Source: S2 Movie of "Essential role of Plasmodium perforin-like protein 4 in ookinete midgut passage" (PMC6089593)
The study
The authors disrupt the pplp4 gene in the rodent malaria parasite Plasmodium berghei and compare mutant with wild-type parasites through the mosquito stages. The ookinete is the crescent-shaped, invasive stage that develops from the round zygote in the mosquito midgut; it can also be grown in culture.

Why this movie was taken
It is the wild-type (WT) example in a motility assay; a companion movie shows a mutant. Ookinetes cultured in vitro were mixed with Matrigel, a gel, and filmed by time lapse. The image is a single greyscale panel; no fluorescent marker is mentioned for this assay, so there are no colours to read. The paper does not identify the other round or bright objects in the field. Frames are 5 s apart; the printed clock (minutes:seconds) runs from 00:00 to 13:15. Scale bar 5 µm.

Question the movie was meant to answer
What does a wild-type ookinete do in Matrigel over this period: does its position, orientation or shape change, and if so how fast and along what path?

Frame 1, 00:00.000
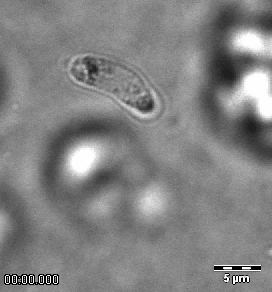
The system is a single wild-type *P. berghei* ookinete, the stage that must cross the mosquito midgut wall to found an oocyst. The ookinete has no cilia or crawling protrusions. In other work, it glides: an actomyosin motor, anchored to the inner membrane complex beneath the plasma membrane, drives surface adhesins of the CTRP type rearward, pulling the cell forward apical end first. Micronemes at that end secrete the adhesins. Subpellicular microtubules and the pellicle hold the curved shape, and in gels that curvature, with the cell's chirality, commonly yields a corkscrew path. Matrigel here stands in for tissue, giving the parasite a three-dimensional substrate to grip. The assay asks whether this cell moves, turns or bends, providing the reference for the mutant lacking PPLP4, a protein of the pore-forming family.

At time zero the ookinete is fully elongated and gently bent, about 10–11 µm long and 3 µm wide, with a smooth, intact outline, so the transformation from round zygote looks complete. Dark granules cluster toward both ends, probably haemozoin carried over from the blood stage. Neither end can yet be called apical, and one frame cannot show whether the cell is gliding. The large blurred bodies nearby lie out of focus and are unidentified, possibly blood cells.

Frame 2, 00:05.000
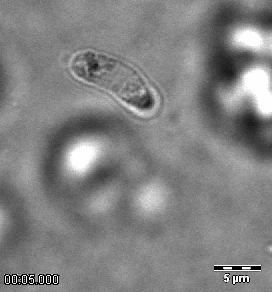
The ookinete has not clearly glided in these 5 s. Its small displacement is mostly shared by the neighbouring out-of-focus bodies, all shifting about 0.3 µm the same way, so the gel or stage probably drifted. Wild-type ookinetes in Matrigel typically glide at several µm per minute in other studies, which would be only about half a micrometre here, so one interval cannot separate slow gliding from a pause.

Inside the cell there is more change: the dark granules at both ends have rearranged relative to one another and to the outline, while the bend and length are nearly kept. The parasite may be starting to roll about its long axis, as expected if the motor pulls adhesins along a helical track, with the pellicle holding the body's curve. Granule jostling in the cytoplasm or a slight focus change could produce the same pattern. Neither end is leading yet, so the apical pole remains unassigned.

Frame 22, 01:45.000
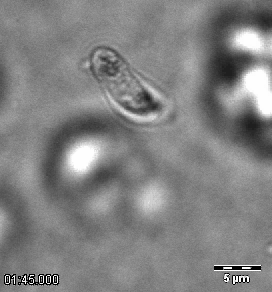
The ookinete is now moving under its own power: it rolls, turns and tilts while creeping forward. The neighbouring bodies stay put, so stage drift cannot explain it. Over 100 s one end advances about 1 µm and the opposite end follows by 2–2.5 µm while swinging round, turning the long axis by roughly 15°, mostly by 00:40. The midbody covers only about 1.3 µm, under 1 µm/min in this plane. The advancing end is provisionally the apical, leading one.

The rear also leaves the focal plane: its bright rim fades by about 00:30 and a dark rim replaces it from about 00:50, while the front and the neighbours look unchanged. The cell therefore now lies obliquely in the gel, so part of its movement is in depth.

The body's bend reverses too. The side that was hollow at first straightens by about 00:40 and is bulging by 01:45, while the granules rearrange. This strengthens the rolling interpretation over granule jostling: a stiff, curved pellicle would look straight midway through a half-turn. The tilt or active bending could contribute. Probably adhesins dragged along an oblique track supply the torque. A small particle stays beside the rear end, perhaps shed surface material or stuck debris.

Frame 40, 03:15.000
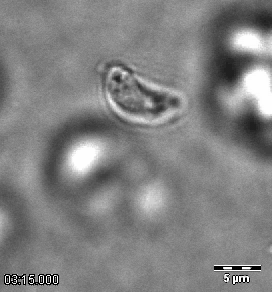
The ookinete is now gliding steadily along a curved path, the same end still leading. Over 90 s the midbody advances about 1.5–2 µm, or roughly 1–1.3 µm/min in this plane, faster than before, while the neighbours stay fixed. The front veers toward the hollow side and the rear follows, so the long axis swings back by about 15–20°, opposite to its earlier turn. Having both ends move forward argues against pivoting in place and strengthens the provisional apical assignment.

The bend deepens but does not reverse again, so no second half-turn has occurred. The front narrows as dark granules come to lie near its tip, and those at the rear gather into a compact spot. The rear keeps its dark rim, more strongly than before, while the front stays bright-rimmed, so the cell is still steeply tilted in the gel; this explains part of the shortening, to about 9 µm end to end. A partial roll or active bending could add to it. Probably the motor is converting body curvature into a turning, perhaps helical, track. The small particle travels with the rear, so it is likely attached, perhaps as shed surface material.

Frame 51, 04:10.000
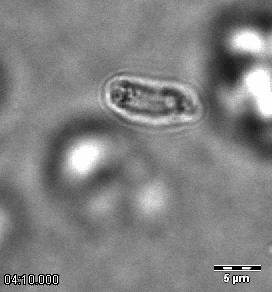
The ookinete keeps gliding with the same end leading, and it levels out in the gel as its rear comes back through the focal plane. Over 55 s the front advances about 2 µm and the midbody about 1.4 µm, or roughly 1.5 µm/min in this plane, slightly faster than before. The rear swings sideways behind the front, turning the long axis by another 15° or so in the same sense as the last turn, as on a curved or helical track. Between about 03:35 and 03:55 the rear's dark rim turns bright, matching the front, while the neighbours keep the same focus.

The deep bend unfolds progressively until the hollow side is almost flat. The pointed front becomes blunt, the compact rear granules spread into a cluster, and apparent length recovers to about 10 µm. The loss of tilt makes much of the earlier shortening projection. Probably the curved pellicle is also being rolled so that its bend lies along the viewing direction; active straightening remains possible. A reversed bend next would favour rolling. The particle at the rear is no longer visible, either released or carried out of focus.

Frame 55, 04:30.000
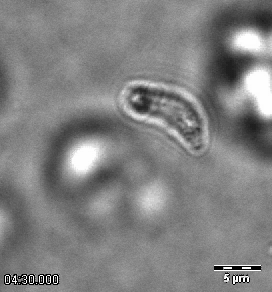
The ookinete has sped up and completed the predicted bend reversal, which fits a second half-turn of a gliding, rolling cell. Its rear advances about 1.7 µm in 20 s, roughly 5 µm/min in this plane and about three times the previous rate, while neighbouring bodies stay put. The same end still leads, further supporting its assignment as apical. Its tip swings about 4 µm, turning the long axis by roughly 25°, now in the opposite sense and again toward the hollow side. Alternating turns are what a helical track looks like in projection.

The new hollow appears first near the front at about 04:15–04:20, then deepens toward the midbody, with the largest swing in the last 5 s. The rear granules regroup into a compact cluster and the front tapers again. A perfectly rigid roll would reveal the curve along the whole body together, so the pellicle probably also flexes as the apical end pulls into a new path; tilt could contribute.

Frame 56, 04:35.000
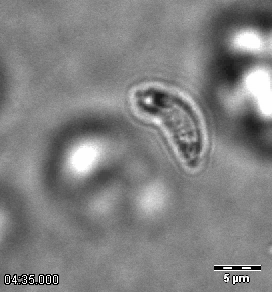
The ookinete accelerates into a burst of gliding and slides round its own bend. In 5 s the front advances nearly 2 µm and the rear just over 1 µm, while neighbouring bodies stay fixed. That is roughly 14 µm/min at the rear, well above the preceding 20 s average. The same end leads, which strengthens the apical assignment, and the long axis turns another 15° or so toward the hollow side.

The bend now lies much closer to the rear as a sharper notch, while the front half has straightened. Its position in the gel has barely changed, so the body seems to thread past a nearly fixed place. A stiff curved cell simply rolling would carry its bend along, so this adds to the evidence that the pellicle flexes. Probably adhesins gripping the matrix there stay put as the motor pulls the cell past them; a local gel obstacle could also do it. The rear granules shift forward with the cell.

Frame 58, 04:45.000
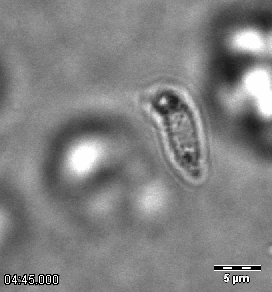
The ookinete finishes threading through its bend and then slows, so the fast phase looks like a brief burst. Over 10 s its front advances about 1.4 µm and its rear granules about 1.5 µm, while neighbouring bodies stay fixed. The rear covers most of that in the first 5 s (roughly 14 µm/min) and then drops to about 4 µm/min; the front slows less. The long axis turns another 15° or so in the same sense.

The sharp notch shallows as the rear draws past nearly the same place in the gel, leaving the body almost straight. That supports a fixed grip or gel constraint with a flexible pellicle. The front's formerly hollow flank now bulges slightly and its granules rearrange, perhaps the start of another roll.

The rear outline opens, with a faint wisp behind it. The rear probably tilts out of focus, though shed surface material, as gliding parasites commonly leave behind, is also possible.

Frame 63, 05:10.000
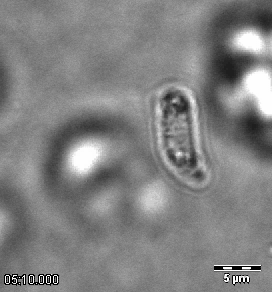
The ookinete has almost stopped advancing after its burst, but it keeps rolling and is setting up another turn. Over 25 s the leading end creeps forward only about 0.5–0.7 µm, roughly 1.5 µm/min in this plane. The rear shifts about 1 µm, mostly sideways, swinging the back two-thirds of the body by about 15° while the neighbours barely move.

The bend reverses again, starting at the front. From about 05:00 the previously bulging flank becomes hollow just behind the leading tip, which now hooks toward that side, and the opposite flank rounds out. Granules rearrange at both ends at the same time, so a third half-turn is probably beginning. As at 04:15–04:20, the front bends first, again arguing for a flexing pellicle rather than a rigid roll; tilt may contribute. The apical end may be establishing new adhesions before the next advance.

The rear outline closes and the wisp fades, favouring the earlier tilt explanation over shed material.

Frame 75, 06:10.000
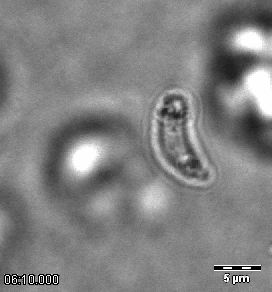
The ookinete stays in its slow phase and settles into a full crescent, so the third half-turn looks largely complete, with little forward travel. Over 60 s the rear advances about 0.6–0.8 µm and the front ends up only about 0.5 µm away, while the neighbours stay fixed. That is under 1 µm/min in this plane, though movement in depth would be missed.

The hollow that began behind the leading tip now extends along most of that flank, and the midbody bows outward on the other. The front first pushes slightly forward until about 05:50, then swings toward the hollow side. The rear narrows as its granules gather into a dense band by about 05:40, much as in earlier strongly bent phases. This front-to-back spread again suggests flexing combined with rolling. Probably the motor is turning the cell without enough firm adhesion for a fast advance; gel resistance ahead is an alternative. A slight waist beside the rear granules could mark such confinement.

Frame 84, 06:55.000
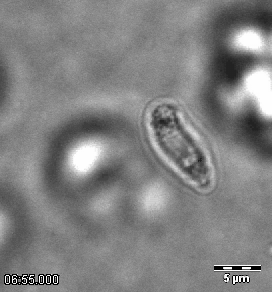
The ookinete unfolds its crescent and turns rather than advances, apparently heading toward a fourth half-turn. Over 45 s its midbody moves forward only about 0.6 µm, under 1 µm/min in this plane, while the neighbouring bodies stay fixed. The same end leads, pushing ahead by somewhat under 1 µm, while the rear swings about 2 µm, mostly sideways toward the bulging flank. The long axis therefore turns by about 15–17°, opposite in sense to the turn made during the burst.

Little changes until about 06:20. The hooked front then straightens first, leaving the hollow nearest the rear granules by 06:40, and the rear aligns by 06:50–06:55. As the front unbends, its granules line one flank, and the dense rear band spreads last. This resembles the flattening at 04:10 and fits rolling of a curved cell, but the front-to-back order again implies a flexible pellicle. No burst of gliding accompanies it. The waist beside the rear granules fades as the body straightens, so it was more likely part of the bend than a gel constriction.

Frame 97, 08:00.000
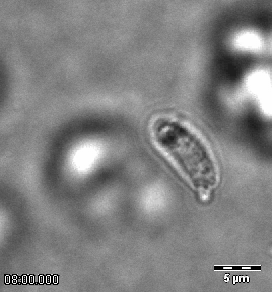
The ookinete appears to complete a fourth half-turn while still creeping forward, and its apical tip begins to leave the focal plane. Over 65 s the midbody advances about 1 µm, just under 1 µm/min in this plane, while the neighbouring bodies stay fixed. The rear closes up by 1–1.5 µm, much as the front advances, and the long axis hardly turns. The previously bulging flank flattens and the opposite flank bows out, fitting continued rolling. The rear granules gather as in earlier bent phases.

The front tapers by 07:30, its outline opens around 07:40, and a narrow nub shows faintly by 07:50 and clearly by 08:00, about 1 µm wide with a sharp neck behind it. The nub is bright inside a dark rim, the reverse of the rest of the outline and the same inversion the rear showed while it was tilted before 03:35. The apical end is therefore probably turning up or down out of focus, with the neck marking where contrast flips; squeezing into a tight gap in the gel could add to it. A tilting front should let the inverted zone spread rearward, whereas a tight gap should hold the neck in one place in the gel.

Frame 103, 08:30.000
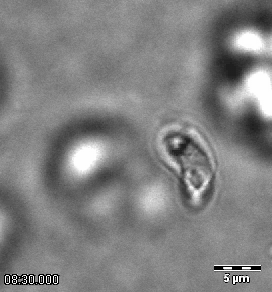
The ookinete is advancing faster again as its apical end dives or climbs out of the focal plane. Over 30 s its rear granules move forward about 1.5 µm, roughly 3 µm/min, while the neighbouring bodies stay fixed and keep the same focus. The leading tip gains only about 1 µm in this plane and swings toward the flatter flank, turning the long axis about 10°, and the cell looks up to 1 µm shorter.

The nub changes little until 08:15. From 08:20 the front third broadens, with a dark outer contour around a bright V, the inverted contrast expected of a tilted, out-of-focus end. The neck does not stay put in the gel: it shifts about 1.5 µm rearward as the body moves forward, so the inverted zone spreads along the cell. That is what a tilting front predicts and a tight gap does not, although some confinement could still contribute. Probably the motor is steering the curved cell along the depth component of a helical track, so in-plane speeds underestimate its travel.

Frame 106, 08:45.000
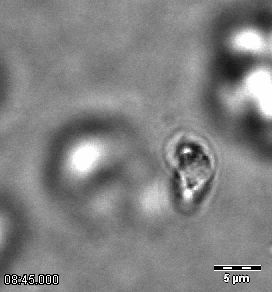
The ookinete is now in a second faster gliding phase, much of it apparently in depth: its body is sliding obliquely through the focal plane behind a tilted apical end. Over 15 s the rear granules advance about 1.5 µm, roughly 6 µm/min and twice the preceding rate, while the neighbouring bodies stay fixed. The tip moves about 1 µm, mostly sideways toward the notched flank, and the long axis turns about 15–20°.

The sharply focused rear part shortens as the broad, inverted-contrast front lengthens. The boundary between them stays nearly fixed in the gel on one flank and shifts by up to 1 µm on the other. A cell gliding through a fixed focal plane would do this, supporting the depth leg of a helical track, although flexing at a fixed grip could contribute. The further 0.5–1 µm of shortening is therefore probably projection, not contraction. The granules rearrange throughout, so rolling probably continues. A faint speck uncovered behind the rear lies where one already lay at 00:00, before the cell passed over, so it is a fixed object in the gel rather than shed material.

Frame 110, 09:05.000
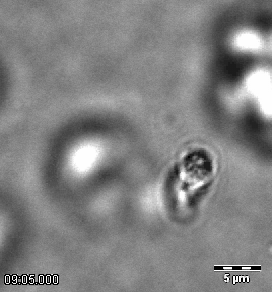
The ookinete keeps gliding obliquely through the focal plane, but this second fast phase is fading. Its tilted front advances almost 1 µm in the first 10 s (about 5 µm/min in this plane), then only 0.2–0.3 µm in the next 10 s, while neighbouring bodies stay fixed. Overall the rear granules shift about 1 µm. The long axis turns another 15–25° in the same sense, the front swinging toward the notched flank as the rear moves the other way.

The focused rear rounds up to about 3 µm across while the out-of-focus front lengthens. The notch shifts only about 1 µm in the gel as it fills, again fitting a cell sliding past a grip point or through the focal plane. Nearer the tip, the notched flank bulges and the opposite one begins to hollow, perhaps the start of another front-first bend reversal. Granules rearrange, so rolling probably continues.

The speck stays put as the rear draws away, as expected of a fixed object in the gel. The cell leaves no other visible trail here, although unlabelled surface material could be too faint to see.

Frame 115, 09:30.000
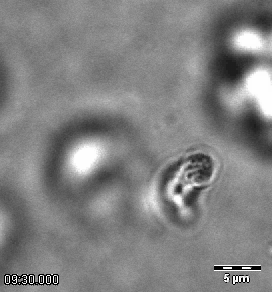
The ookinete has slowed but is still rolling, and the bend reversal that began near its tip now involves most of the body, probably a fifth half-turn. Over 25 s its rear advances only about 0.6 µm and the tilted front slightly less, roughly 1–1.5 µm/min in this plane, while the neighbouring bodies stay fixed. The long axis hardly turns, so the second fast phase has ended in this view, although travel in depth could be missed.

The formerly notched flank fills in by about 09:20 and then bows out smoothly. The opposite flank hollows, with the deepest point shifting from near the tip to just ahead of the rear granules. This front-to-back spread again suggests a flexing pellicle combined with rolling. A dark spot ahead of the rear drifts toward the bulging flank as the rear granules rearrange into transverse streaks, consistent with axial rotation, though focus may contribute. The front remains out of focus, so the cell is still tilted. Probably the motor keeps supplying torque while adhesion gives little net forward traction.

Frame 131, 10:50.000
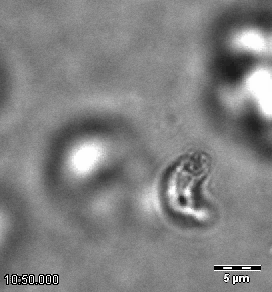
The ookinete is steering again rather than travelling in this plane: its apical end swings round into the hollow side while its rear stays nearly in place, completing the crescent begun in the fifth half-turn. Over 80 s the front moves about 2 µm, fastest from about 09:55 to 10:10, whereas the rear shifts only about 0.5 µm, mostly sideways. The long axis turns roughly 35°, opposite to the previous turn, continuing the alternation expected of a helical track.

The rear meanwhile follows the front out of the focal plane. Its bright rim is lost between about 10:00 and 10:15 and is dark by 10:25, the same inversion the front already shows, so the whole cell now lies on one side of the plane it occupied while fully bright-rimmed. The near-standstill thus hides some movement in depth.

The outer flank barely moves in the gel as the hollow widens from beside the rear granules into the midbody. This unequal motion again favours a flexing pellicle, probably with the front adhering and pulling. The dark internal spot moves about 1.2 µm forward; since the rear is moving in depth, changing projection is likelier than shifting contents. The rear narrows and its granules rearrange, consistent with continued rolling.

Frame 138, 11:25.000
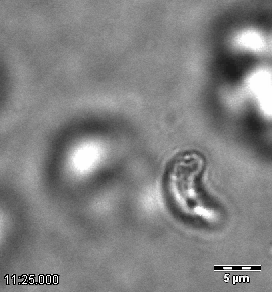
The ookinete turns its steering into slow forward gliding, and its tight crescent starts to open. Over 35 s the front and the dark internal spot each advance about 1 µm, mostly after 11:00, or roughly 1.5–2 µm/min in this plane, while the neighbouring bodies stay fixed. The rear shifts about 0.5 µm sideways toward the bulging flank, so the long axis turns another 20° or so in the same sense as before.

The sharp hollow behind the front widens into a smoother curve, and apparent length grows by about 0.5 µm. The bend has not reversed, so a sixth half-turn is at most beginning. Spot and front now move together, which makes movement of the contents within a stationary cell less likely here. The rear outline becomes crisper but with a stronger dark rim, so the rear is not returning to focus; it now lies clearly on the same side of the focal plane as the front. Its granules regroup from scattered dots into curved streaks, consistent with rolling. Probably the apical end has gained traction along its new heading, drawing the body after it.

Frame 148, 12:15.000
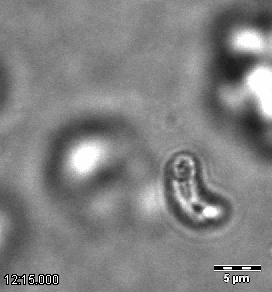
The ookinete has gone back from gliding to steering: its apical end swings further into the hollow side while the body creeps forward. Over 50 s the dark internal spot advances about 0.8 µm, roughly 1 µm/min in this plane, and the neighbouring bodies stay fixed. The rear shifts about 0.5 µm toward the bulging flank, turning the long axis another 10–15° in the same sense.

The rear granules change first, gathering from curved streaks into a compact, rounded cluster by about 11:50 as the rear straightens. The front then turns, mostly between 11:50 and 12:00, and becomes blunter with a shorter bright core, probably because it tilts more steeply in depth. The smooth curve tightens into an elbow nearer the front. The opening seen at 11:25 was therefore not the start of a sixth half-turn. Straightening behind a sharper front bend again favours a flexing pellicle, perhaps with limited rolling; the motor is probably active but gains little net traction.

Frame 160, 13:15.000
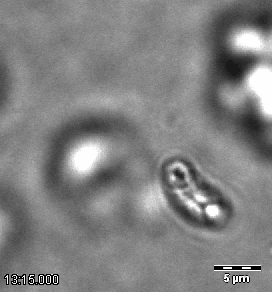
The ookinete ends the movie still turning, with almost no in-plane advance, and is probably starting a sixth half-turn. Over 60 s its tilted front gains less than 0.5 µm while the neighbouring bodies stay fixed. The rear swings about 1 µm toward the bulging flank and slightly forward, turning the long axis another 10° or so in the same sense.

The elbow opens mainly from 12:35 to 12:55, leaving the hollow flank almost flat. At the same time the dark spot behind the front shrinks to a narrow gap, a bright patch appears near the formerly hollow flank, and the rear granules condense. The whole outline stays dark-rimmed, so the cell remains out of the focal plane. Rearrangement at both ends fits rolling, as in earlier flattenings, though unbending or changing tilt could contribute. The bend has not reversed.

Across the movie, this wild-type cell moves by brief glides between longer turning phases, with alternating bends and one end leading. Its tilt also alternates: the rear lay out of focus early on, the whole cell then levelled, and the front and later the rear left the plane again. That fits a corkscrew path, although depth was not measured. Turning without in-plane advance shows the motor is probably still active, with poor traction or with travel hidden in depth.

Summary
This movie follows one wild-type ookinete gliding through Matrigel. In other work, an actomyosin motor beneath the plasma membrane pulls secreted surface adhesins rearward, while microtubules and pellicle maintain the cell's curve. These molecules are not seen here.

The cell creeps at about 1–1.5 µm/min until 04:10, one end leading throughout, so that end is probably apical. Its bend reverses by 01:45 and again by 04:30, with internal granules rearranging, which suggests rolling. It then bursts forward, the rear reaching roughly 14 µm/min between 04:30 and 04:40. Slow turning follows, with further bend reversals, and a second faster phase at about 08:15–08:55 reaches about 6 µm/min in this plane. After 09:05 it mostly turns in place, as far as this plane shows. Its tilt changes too. The rear is out of focus with inverted contrast from about 00:50 to 03:35 and the cell is level from about 03:55 to 07:40. The front then inverts from about 07:50 and the rear follows by 10:25, while the neighbours look unchanged. Fast travel is therefore intermittent, whereas turning continues through most of the movie.

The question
The movie answers partly: clearly in the image plane, incompletely in depth. The ookinete changes position, orientation and apparent shape. Its midbody ends about 14.7 µm from its start, a net speed near 1.1 µm/min, with about 13 µm of this gained by 09:05. That is slow beside the 10.5 ± 2.3 µm/min apparent speed reported for wild-type ookinetes tracked in three dimensions in Matrigel (PMC4286792), though that figure counts the whole path rather than net distance and only the bursts here approach it. The in-plane path curves, its heading changing by about 40° between the first four minutes and the middle of the movie. The long axis swings both ways: it stands about 90° from its starting direction by 09:30, then turns back about 70°. Shape alternates between crescents and straighter forms; much of the shortening is probably tilt. Alternating bends and focus changes fit a corkscrew, but do not prove one. In the companion movie the pplp4-disrupted ookinete also glides, bends front-first and goes in and out of focus, ending about 22 µm from its start over the same period. One cell of each kind cannot define wild-type behaviour or show what PPLP4 does, but these two movies give no sign that the mutant cell is slower.

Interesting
First, bends often reverse front-first, and at 04:30–04:40 the bend stays within about 1 µm of one place in the gel while the body slides past. The pellicle may flex around an adhesion or gel constriction. I am moderately confident; rapid three-dimensional imaging with a membrane label and beads in the gel would separate flexing from tilt and reveal traction.

Second, turning continues when in-plane advance nearly stops, as after 09:30. Torque may persist without enough grip for travel; stationary rotation is a known ookinete behaviour (PMC4286792). Hidden depth movement is a real alternative, because the rear leaves the focal plane during this stall. My confidence is low to moderate; volumetric tracking, varied gel density and graded actin inhibition would test it.

Third, the two ends cross the focal plane at different times: the rear returns by 03:55, the front leaves from about 07:50 and the rear follows it about two minutes later. The cell may be tracing one slow depth swing of a helix with a period of many minutes, compared with 3.7 ± 1.1 min measured in the mosquito midgut (PMC4286792). Wandering through an uneven gel is an alternative. Confidence is moderate for the depth change and low for the helix; a focal stack every few seconds would settle it.

